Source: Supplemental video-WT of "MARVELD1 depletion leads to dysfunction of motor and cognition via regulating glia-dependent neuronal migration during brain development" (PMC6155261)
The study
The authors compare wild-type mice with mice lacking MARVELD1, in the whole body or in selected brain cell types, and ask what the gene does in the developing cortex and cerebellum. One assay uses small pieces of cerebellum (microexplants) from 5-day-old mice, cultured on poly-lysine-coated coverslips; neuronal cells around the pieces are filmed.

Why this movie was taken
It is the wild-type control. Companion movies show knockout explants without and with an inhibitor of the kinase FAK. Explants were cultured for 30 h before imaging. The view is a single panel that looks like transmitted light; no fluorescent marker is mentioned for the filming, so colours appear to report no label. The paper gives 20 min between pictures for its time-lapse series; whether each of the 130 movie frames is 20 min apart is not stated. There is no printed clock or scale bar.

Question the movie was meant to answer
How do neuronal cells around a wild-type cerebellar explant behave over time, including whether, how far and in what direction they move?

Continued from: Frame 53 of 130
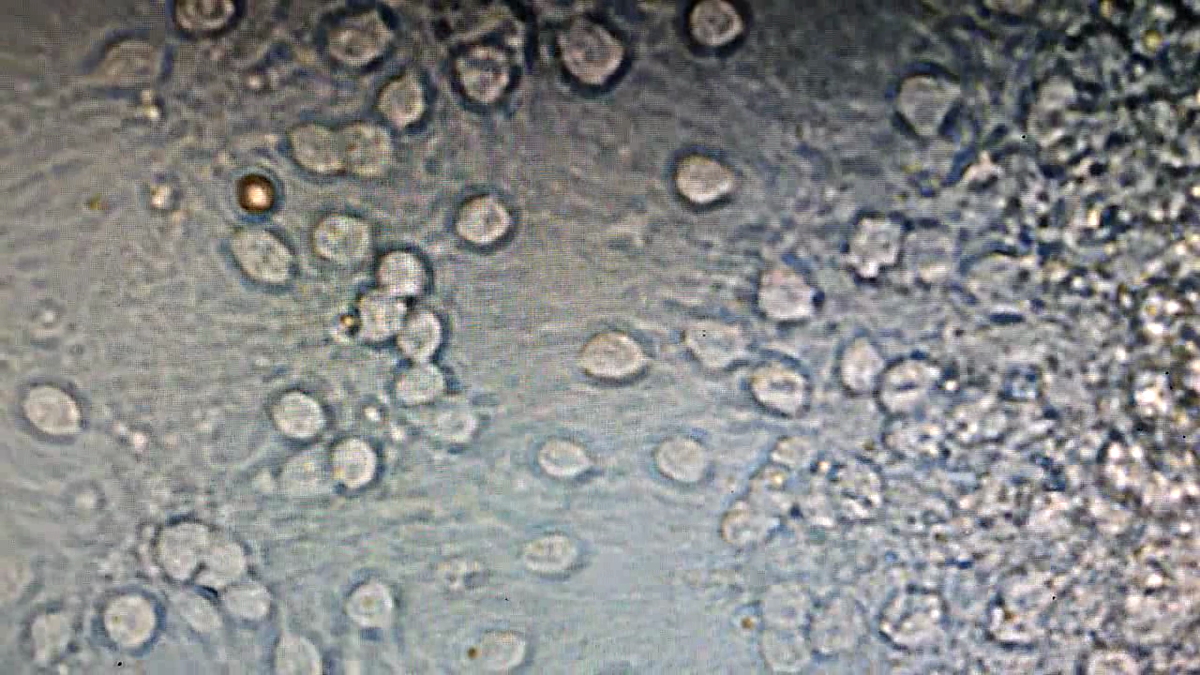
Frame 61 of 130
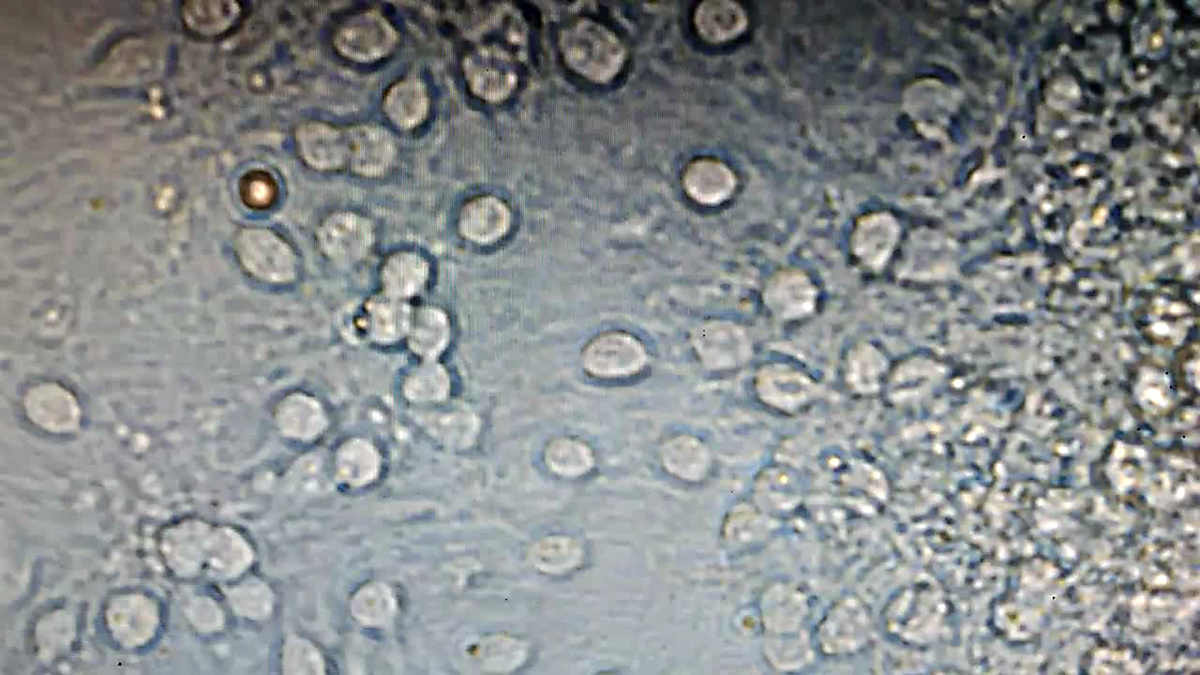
The neurons are pulling in their uneven edges and returning to compact forms, so the polarity several had shown did not lead to movement. The scalloped marginal soma loses its lobes by about frame 57 and by frame 61 is a smooth oval that narrows along the margin. That recovery argues against degeneration and suggests its cortex briefly blebbed, or its edge buckled between adhesions that later released.

The angular soma nearby becomes round, and two isolated cells lose their explant-facing points. Cortical actomyosin has probably regained the upper hand over weak process attachments. One soma near the margin does the opposite, tapering toward the tissue by frame 61. Apart from the small shared drift, no soma makes a clear step.

The dark bar in the marginal cell persists without daughters separating, which favours a nuclear fold or cleft over a dividing chromosome plate. Farther out, two clustered cells come to share one outline, probably by overlap, while the cluster stays joined.

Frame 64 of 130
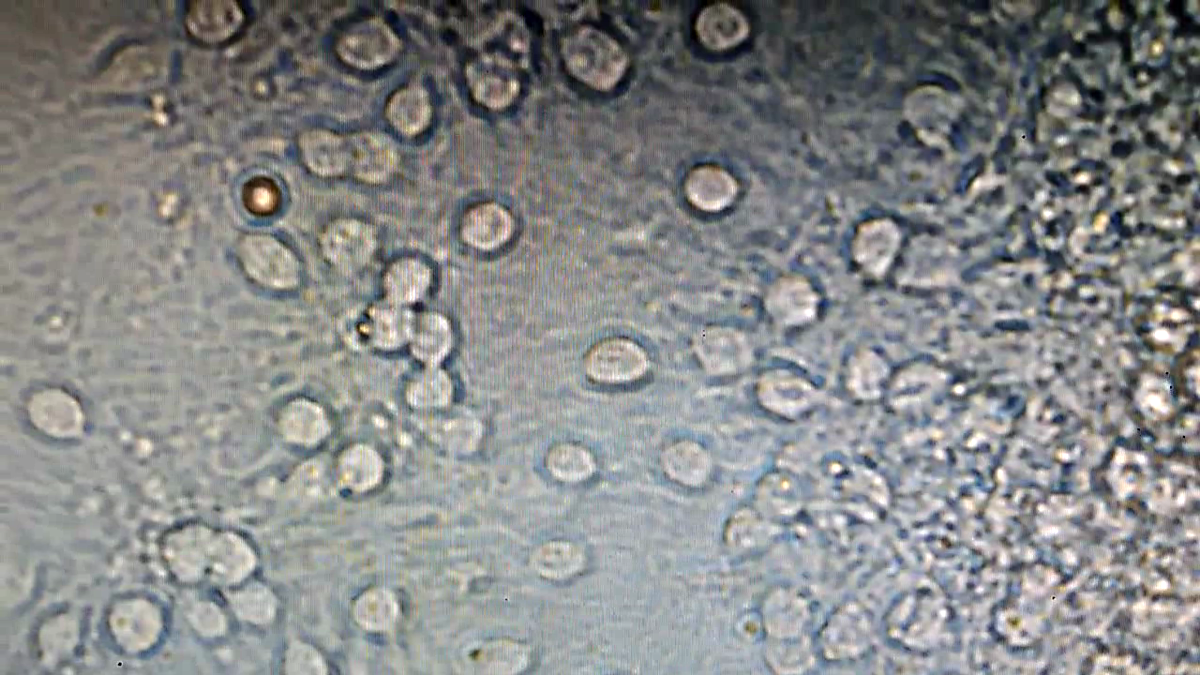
These frames add almost nothing about the neurons, because they appear to hold one recorded picture. Every soma, the refractile body and even the finest explant texture keep their arrangement while the whole view slides together by a small fraction of a cell diameter, mostly along the explant margin. Such a slide, continuing while the picture itself does not change, probably comes from recording or display rather than from the culture, so it is neither migration nor the tissue shifting.

The compact forms reached by frame 61 and the marginal cell with the dark bar are therefore unchanged here, but that cannot be counted as a resting phase or as fresh evidence against division. In other preparations, granule neurons do alternate saltatory moves with transient stops (PMC5483635), yet a true pause must be judged between different pictures. Across this movie the number of separate looks at the cells is smaller than the number of frames.

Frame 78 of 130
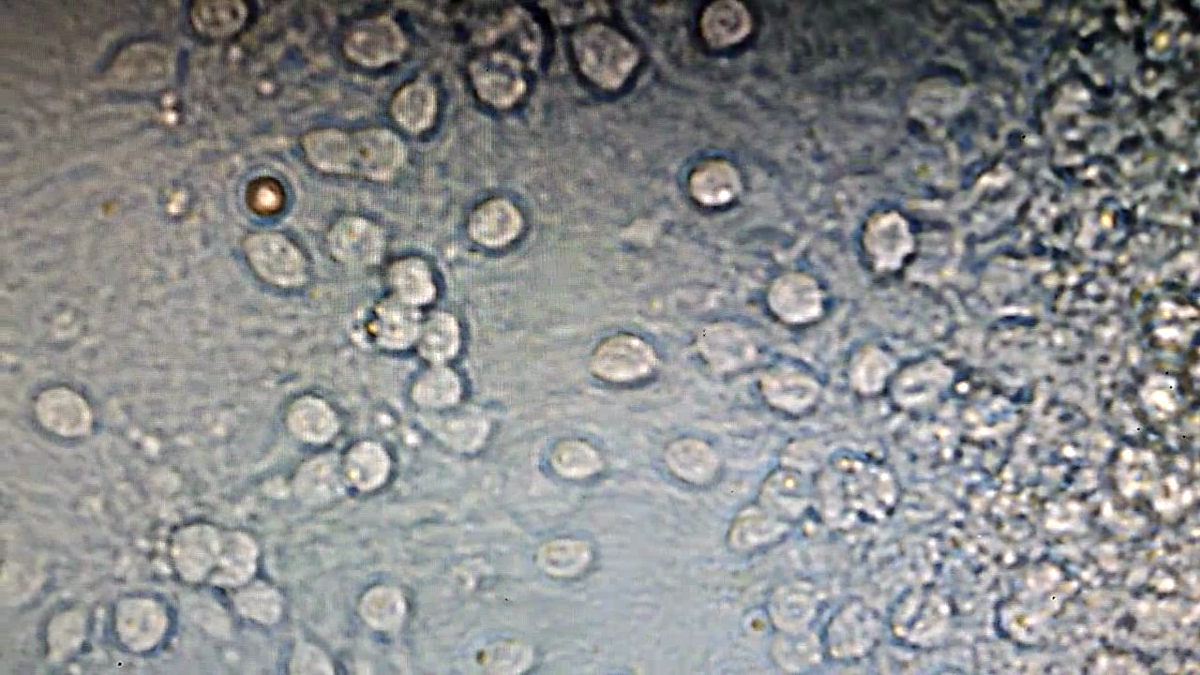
The neurons still change surface and contacts without travelling; discounting the shared drift, no soma makes a clear step. The marginal soma that had smoothed by frame 61 roughens again, angular by about frame 69 and fully scalloped from frame 73. Its pale, flat neighbour on the explant side fades meanwhile, leaving fine strands between the soma and the tissue. The soma has probably blebbed, or contracted between remaining adhesions while the neighbour thinned or withdrew; the strands could be retraction fibres or newly exposed neurites. Since its last such episode reversed, cycling cortical tension is likelier than death, though repeated blebbing could mean stress.

A nearby soma loses its angular edge and rounds up, again without advancing. Deeper in the margin, one cell becomes a distinct, granular, bumpy disc, perhaps a degenerating cell, although focus could sharpen it. The dark-barred cell still shows no furrow, and the outer clusters stay joined.

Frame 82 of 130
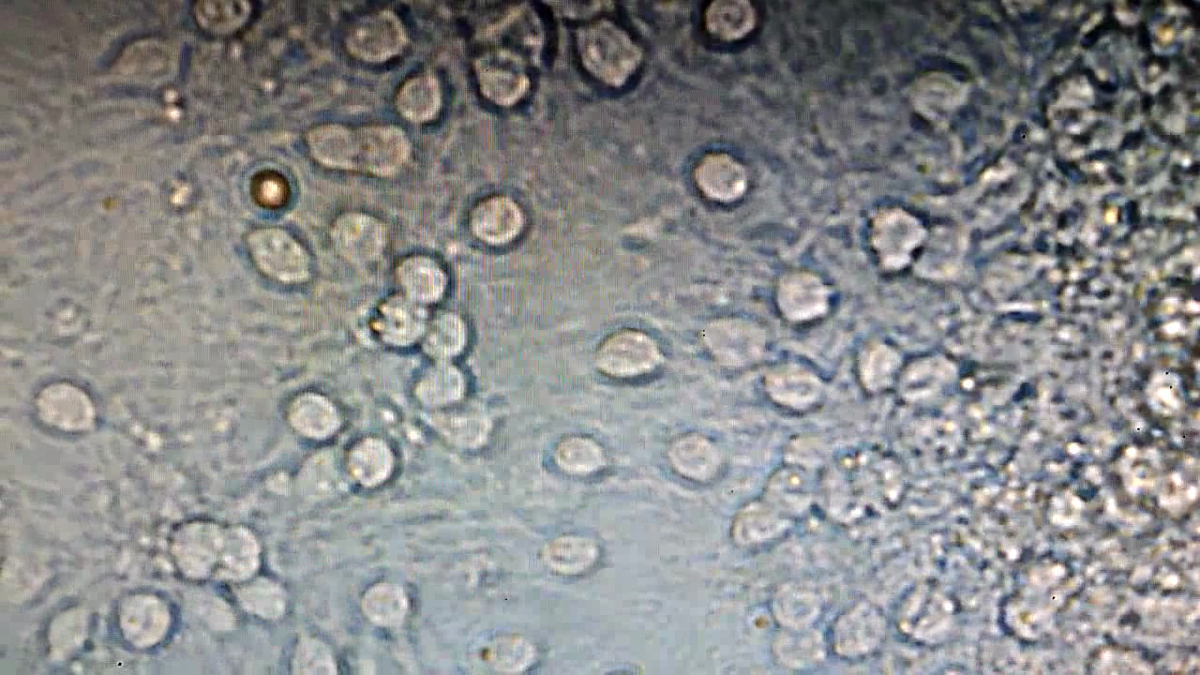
The neurons are still remodelling without travelling. Frames 78 to 81 are almost unchanged, and nearly all the visible change arrives at frame 82, together with a small shared drift and softer explant texture, so a recording jump or refocus may exaggerate it. With drift discounted, no soma makes a clear step.

The scalloped marginal soma becomes broader but keeps its lobes, consistent with cortical tension redistributing around a cell that is still attached. A pale, flat profile is again visible on its explant side where fine strands had stood out. The neighbour there probably thinned or left focus rather than withdrawing for good, so my suggestion of retraction fibres is weaker.

Deeper in the margin, the granular disc loses its crisp border, making degeneration less secure. The dark-barred cell's bar becomes fainter and no daughters appear, again favouring a fold or cleft seen at varying focus. Farther out, the touching pair shares a smoother outline and the cluster stays joined, so these contacts outlast the shape changes.

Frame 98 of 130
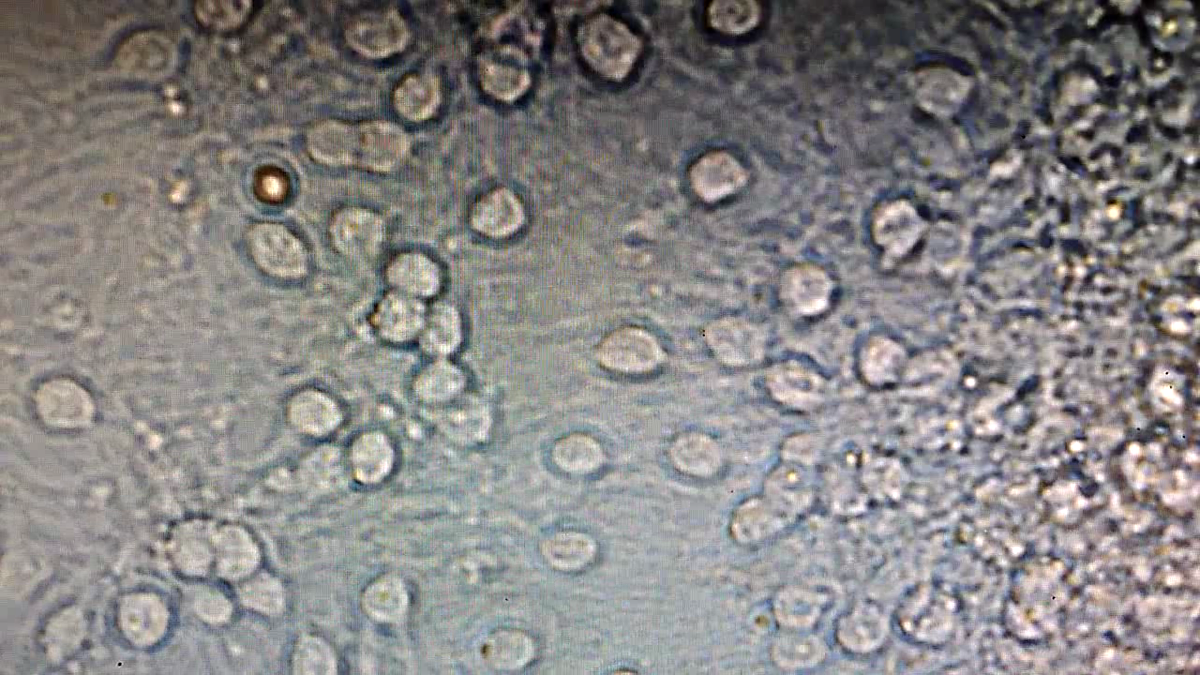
The neurons again pull in uneven edges while staying anchored; discounting a very small shared drift, no soma makes a clear step. The scalloped marginal soma keeps its lobes through frame 88, loses most of them at frame 89, and by frame 98 is nearly round with one short projection left on the side along the margin. Frames 82 to 88 probably repeat one recorded picture, so the loss may have been gradual between pictures. This second recovery favours cycling cortical tension over death. The projection is probably a last bleb or an edge still held by an adhesion, and its pale neighbour remains beside it.

The next soma along the margin changes at the same jump, from narrow and angular to a rounder body, still touching its flat partner. Farther out, one isolated round soma becomes angular, while another loses its explant-facing point, so there is no common polarity. The touching pair shows two outlines again.

Deeper in the margin, the granular disc breaks up into a smaller, indistinct patch. That could be degeneration, but other marginal textures shift too, so focus or overlap remains possible.

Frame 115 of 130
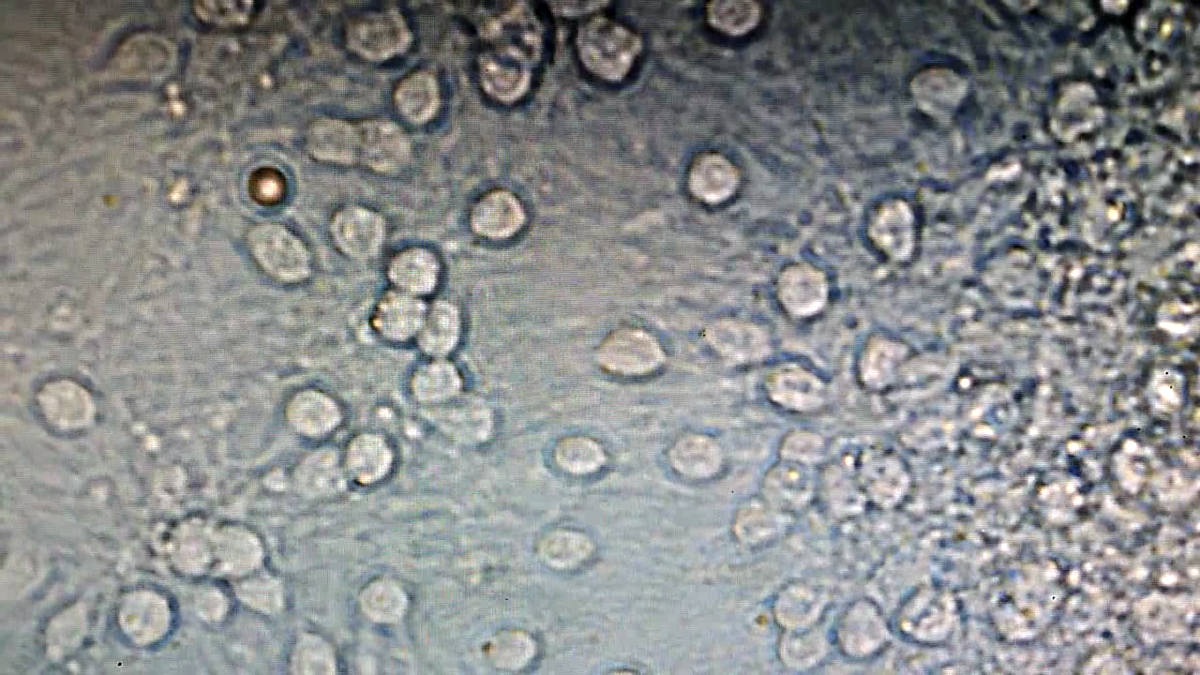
The neurons are still reshaping in place; with the slight shared drift discounted, no separate soma makes a clear step. The formerly scalloped marginal soma broadens its last projection by about frame 107 into a rounded lobe, which from frames 108 to 113 is set off from the body by a waist. At frame 114 the lobe and waist are gone, leaving a smooth oval along the margin. A waist could suggest a cleavage furrow, but no second cell results, so a large bleb that was drawn back in is likelier and again fits cycling cortical tension in a living cell. A small bright bead, perhaps a shed bleb or debris, lies beside it from about frame 102. Its pale neighbour fades by about frame 107, so the two have probably lost contact, though a flat cell could simply have left focus.

The next soma along the margin changes from round to a wedge that narrows toward its flat partner, as if pulled by that contact or extending a process. Farther out, an angular soma rounds up and another loses its point.

Within the margin, rounded profiles become distinct, mostly at frames 107 to 108, and the granular disc regains a crisp round border by frame 115, which weakens my suggestion of degeneration. None emerges, and explant texture shifts simultaneously, so refocus could reveal them. The outer clusters stay joined.

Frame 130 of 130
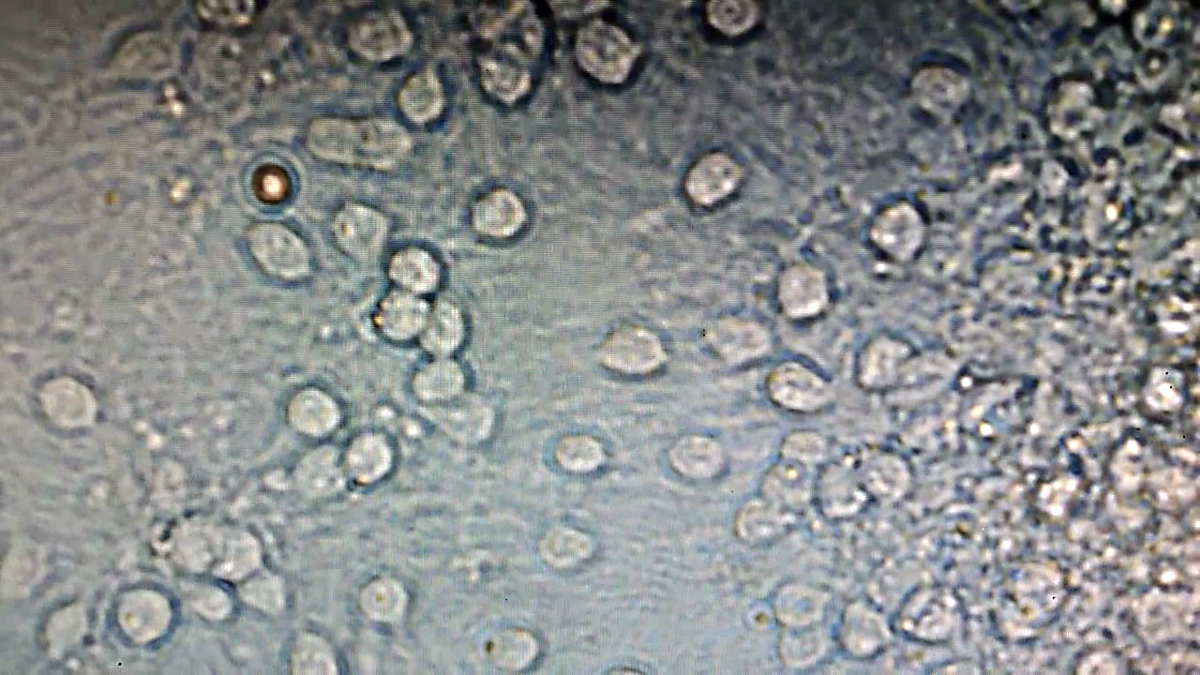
The neurons end the movie as they spent most of it, changing tension and polarity while anchored; with the slight shared drift discounted, no separate soma makes a clear step. Most change comes between frames 120 and 123, when the refractile body's halo also changes, so refocus or a recording gap may exaggerate it.

The formerly scalloped marginal soma shortens from an oval to a rounder, slightly angular body without becoming lobed again. The small bright bead outside its border, present before this interval, brightens, perhaps as a shed bleb or debris coming into focus. Its neighbour stays wedge-shaped against its flat partner. Two isolated somata regain tapers and another squares off, probably through uneven adhesion or new processes. The touching pair again shares an outline, and the cluster stays joined.

Across this field, wild-type neurons remodel repeatedly but rarely travel. The clearest step, early on, was inward and has been lost, while two somata outside the margin end about a quarter of a diameter nearer the tissue. Polarity alone therefore predicts movement poorly here; one field with unknown timing cannot give a wild-type migration rate.

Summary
Neurons shed from the explant, probably mostly granule neurons, rest on a probable neurite bed. Known granule neurons travel in steps: a leading process adheres, motors and actomyosin pull the nucleus forward, and rear adhesions release. Here outgrowth was established by frame 1, and the somata mainly reshaped in place. One isolated soma stepped about a quarter diameter toward the tissue at frames 2-3, held the gain to about frame 21, and had lost most of it by frame 45. Two somata just outside the margin crept inward against steady neighbours: one by about a quarter diameter, reached by about frame 57 and kept, the other by about two-fifths by frame 37, of which it kept about a quarter. Tapers, points and edges formed and withdrew without clear steps. One marginal soma became scalloped around frames 45-53, smoothed by 61, scalloped again by 73, formed a waisted lobe at 108-113 and was smooth by 114. Outer clusters stayed joined. No division was seen. Times are in frames because the interval is not stated, and from about frame 25 many runs of frames (for example 25-32, 37-42, 59-65 and 82-88) seem to repeat one recorded picture, so there are fewer separate observations than frames.

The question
The movie answers it partly. These wild-type neurons remodel continually but barely travel: with shared drift removed, separate somata end within about a third of a diameter of where they began. The shared drift, nearly one cell diameter toward the explant by frame 82, continues while the picture itself is unchanged, so it is not migration. The clearest step (frames 2-3) was inward and was lost. Slow inward shifts of two outer-margin somata remain; cells between and beside them stayed put, so image distortion alone is an unlikely cause. No soma clearly leaves the explant or travels outward. The outward move of the refractile body (frames 12-18), about its own diameter, was probably passive. Earlier outgrowth, before filming, is not excluded. Unknown timing and scale, repeated pictures, and a single field prevent a speed or a comparison with knockouts; the companion movies hold each picture for about five frames, so frame counts cannot be matched between movies.

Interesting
1. *Cycling cortex.* One marginal soma twice became scalloped and recovered (frames 45-61 and 69-114), the second time through a large waisted lobe that left no second cell. This could mean cycling actomyosin tension, blebbing or sublethal stress. I am fairly sure of the shape changes, unsure of the cause, and the apparent suddenness partly reflects when pictures update. Test: image F-actin, myosin and a death dye, with myosin inhibition and reduced illumination.

2. *Polarity with little lasting movement.* Tapers repeatedly formed without advance, and the one clear step slipped back (frames 3-45), while the two gains that lasted were slow and small. Leading adhesions may fail to mature, or rear adhesions fail to release. Moderately sure of the pattern, with mechanism a guess. Test: track centrosome, nucleus and paxillin together on poly-lysine and laminin.

3. *Lasting contacts.* A touching pair alternated between one outline and two (frames 21-130), and an outer cluster stayed joined. Adhesion between neurons may hold somata in place. Confident of the contact, unsure of its effect. Test: label membranes and cadherins, separate cells by laser or calcium removal, and measure movement afterwards.

